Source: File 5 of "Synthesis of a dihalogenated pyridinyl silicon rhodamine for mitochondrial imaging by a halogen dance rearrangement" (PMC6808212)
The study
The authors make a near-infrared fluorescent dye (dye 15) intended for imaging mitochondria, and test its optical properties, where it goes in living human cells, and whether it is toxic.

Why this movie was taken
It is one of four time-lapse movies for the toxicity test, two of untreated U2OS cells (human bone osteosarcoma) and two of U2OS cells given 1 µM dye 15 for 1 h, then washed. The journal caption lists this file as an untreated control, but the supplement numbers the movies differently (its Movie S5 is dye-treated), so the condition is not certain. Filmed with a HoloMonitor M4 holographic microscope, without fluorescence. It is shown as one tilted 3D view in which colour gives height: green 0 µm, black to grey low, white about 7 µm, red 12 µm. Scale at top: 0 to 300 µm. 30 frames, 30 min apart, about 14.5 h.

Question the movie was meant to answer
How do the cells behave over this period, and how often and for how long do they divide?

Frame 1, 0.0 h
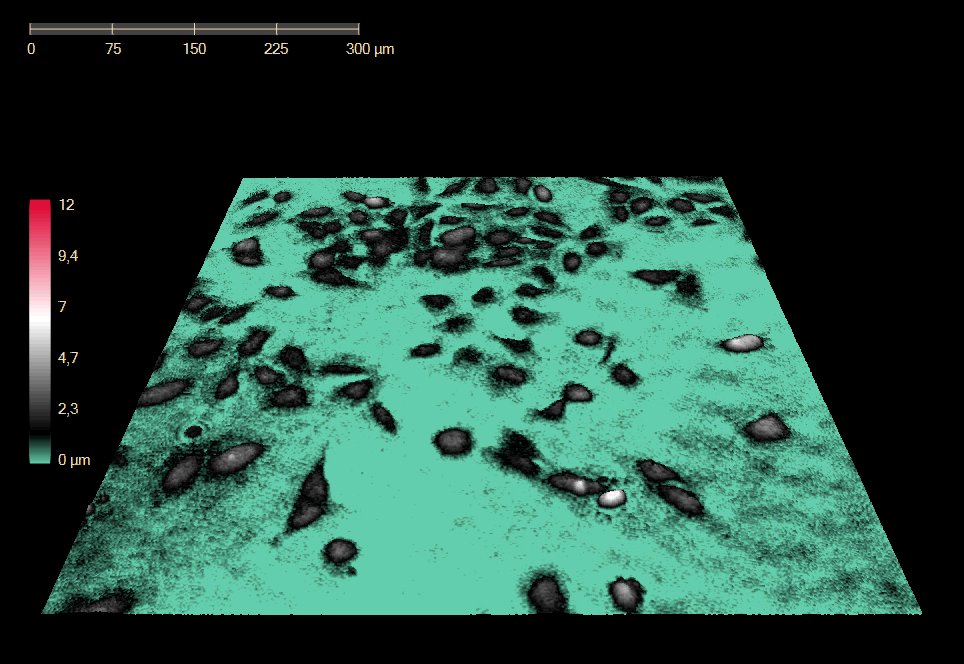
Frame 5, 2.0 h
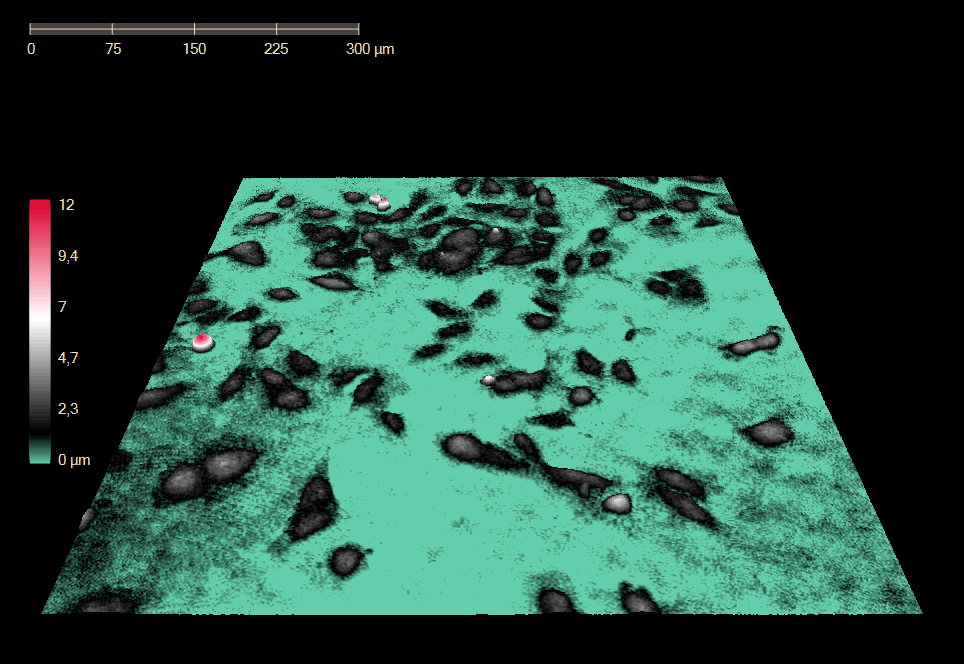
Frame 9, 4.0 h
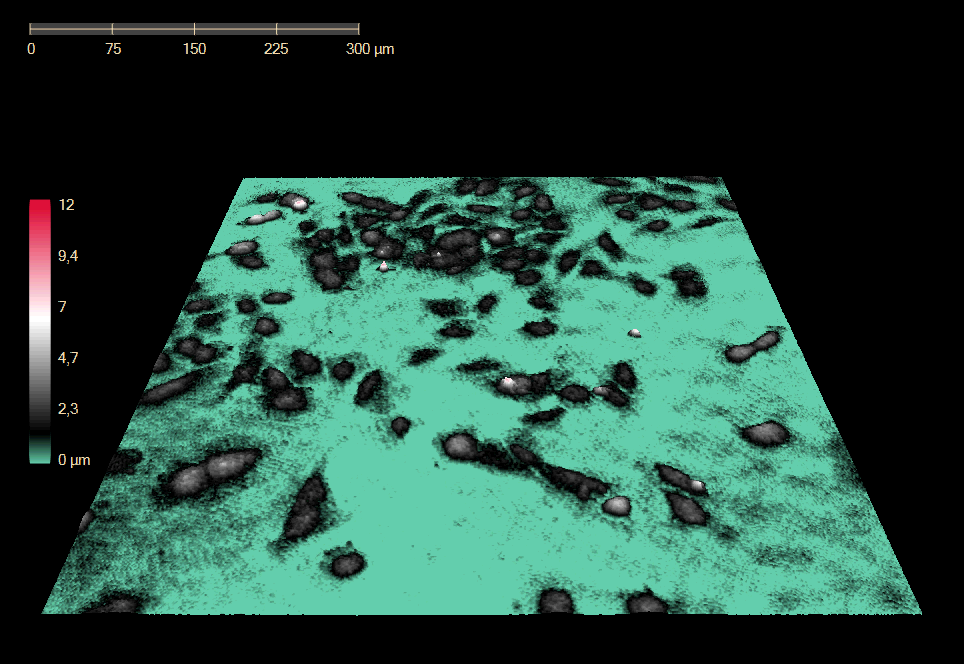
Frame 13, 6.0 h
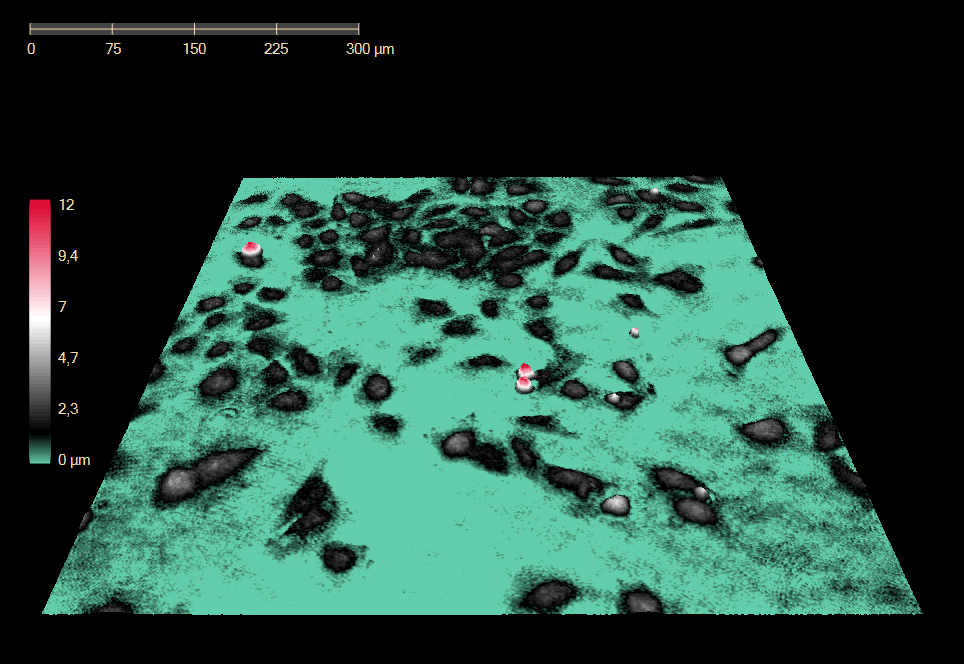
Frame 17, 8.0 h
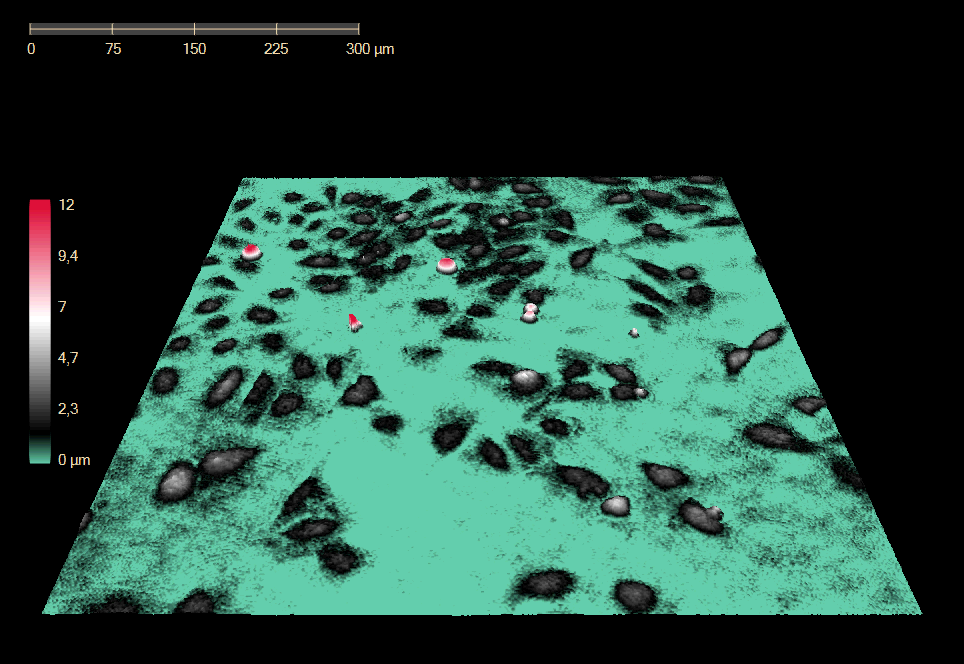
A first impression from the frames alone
Two halves tethered for many hours part and enter mitosis within about 30 min of each other. A thick rod at 0 h flattens to two lobes, narrows to a thin bridge by 8–9.5 h, and the halves become balls at about 10.0 and 10.5 h, leaving four low bodies by 13.5 h. Inherited timing between sisters is one explanation. Another, less explored, is that a persistent bridge kept the cytoplasm continuous, so cyclin B–CDK1 activity or its precursors equalised and coupled mitotic entry. A third is a binucleate cell that pulled itself in two shortly before mitosis. The rod is also thickest at 0 h, which resembles late telophase; a true division then would imply a next mitosis about 10 h later, too short for a normal U2OS cycle. That makes a long-lived link or a binucleate origin worth testing.

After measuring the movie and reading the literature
Joined cell pair divides nearly in step
Two human bone-cancer cells that lay joined end to end for at least nine hours parted and began dividing within an hour of each other, but close pairs with no visible link sometimes do the same, so this one pair does not show that the link set the timing.

What cannot be tested comes first. The pair's birth precedes the movie, and there is no marker for membrane or DNA, so kinship, shared cytoplasm and nuclear number are unknown. One measurement also went against my earlier argument. I had used height times area to say the rod grew too little to be newly divided. Run on a newborn pair elsewhere in the movie, it showed no growth over about 8 h, so I withdraw that argument.

The event itself is real, for one pair. A thick rod near the right margin, 41 µm long, becomes two-lobed by about 1 h and stretches to about 100 µm, its neck falling from 19 to under 1 µm at 9.5 h. The left half is a ball at 10.0 h, the right at 10.5 h, both furrow by 11.0 h, and four flat bodies follow.

Was the rod a cell finishing division at the start? Probably not, but this is weaker than I first said. By three frames after rounding, 12 of 12 newborn pairs were 3.8 µm tall or less; the rod was still 4.2 µm at 2 h. Its mass does not decide: some newborn pairs read as high. A 10 h cycle would be short for U2OS (established knowledge).

Is a link needed for the timing? Of 9 close pairs in four movies that entered mitosis within one frame of each other, 5 were never joined in the traced frames and 2 only in isolated frames. Close in-step pairs are about as many as shuffled times give, 10 against 9.4, one of the 10 being a detector error. So unlinked cells can do this, and chance alone could supply such pairs.

This does not show the link is irrelevant. The target is the only pair of 9 joined until about the hour before entry, and a second pair here may have been joined until 4 h before. Two newborn pairs followed parted after 2.5-3.5 h, so joining for at least 9 h is unusual. The halves also read heavier than 13 of 13 mothers, which a binucleate origin could explain, though thickness inflates the reading.

I favour two separate cells, probably sisters, with inherited timing or chance. Close sister timing is published: mean difference 2.3 h, r=0.85 in leukaemia cells. Bridged sisters acting in step are known in mouse stem cells for fate. The source paper counts divisions and their length and does not mention the pair. What is left as new is one unusually long-joined pair, cause untested.

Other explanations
Binucleate cell that pulled itself in two (about 12%). For: thick unlobed rod at 0 h, halves heavier than 13 of 13 mothers, joining longer than 2 of 2 newborn pairs. Against: cleft by about 1 h; nuclei not visible, untested.
Persistent cytoplasmic bridge coupling entry (about 10%). For: thin link to about 9.5 h, entry soon after. Against: link at threshold before rounding, and 5 of 9 in-step pairs had none. Continuity untested.
Telophase at 0 h with a roughly 10 h cycle (about 8%, raised after the check). For: thickest at 0 h, and mass does not exclude it: flat newborn pairs read about 1450-2240 against the rod's 2179 at 2.5 h. Against: 12 of 12 newborn pairs were at or below 3.8 µm three frames after rounding, while the rod was 4.2 µm at 2 h; 10 h is short for U2OS (established knowledge).
Unrelated neighbours in step by chance with some other reason for joining (about 5%).
Rendering artefact (under 1%): pair traced in every frame, four daughters follow.

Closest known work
Nearest: PMC6303304 (opened): sister cycle lengths in leukaemia cells correlate r=0.85, mean difference 2.3 h over 85 pairs, exponential; by my arithmetic about 20% of sisters differ by 0.5 h or less. Same: close sister timing. Differs: non-adherent cells, births seen, no link considered.
PMC7018508 (opened): states that sister cycle lengths are similar across many cell types. Differs: no physical link.
PMC7594744 (opened): naive mouse ES sisters stay bridged long after division and leave pluripotency together. Differs: fate exit, not mitotic entry.
PMC5823655 (opened): late tension-driven parting of fibroblasts; cites fission of binucleated epithelial cells in 2% per cycle. Differs: no next-mitosis timing in the passages read.
PMC8505897 (opened): chromosome bridges studied through mitosis and G1. Differs: no coupling of the next mitosis in the passages read.
Left as new: one U2OS pair joined for at least 9 h until about the hour before near-synchronous mitosis; kinship and cause unknown.

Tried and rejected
Mass growth as a clock: my earlier reading (1.25x in 9.5 h, so not newborn) is withdrawn. A newborn pair tracked with the same measure did not grow over about 8 h, and another pair appeared to shrink as it spread; the threshold loses thin edges. Mitotic balls read about twofold high in the tilted view.
Close-pair clustering in time: 3 pairs against 1.8 expected in this movie, p=0.27 (40 events curated by eye); pooled detector p=0.47. The detector finds the target pair, so it can see a real case.
Joined state of in-step pairs: traced automatically backwards, checked only against a check pictures; it recovers the target as joined.
Lower-left touching pair: one divided at 8.5 h, the other not by 14.5 h; contact does not force synchrony, but kinship is unknown. Two-lobed body in other2: no matched mitoses.
Failed runs: checks (script errors), a check (crop missed the rod).

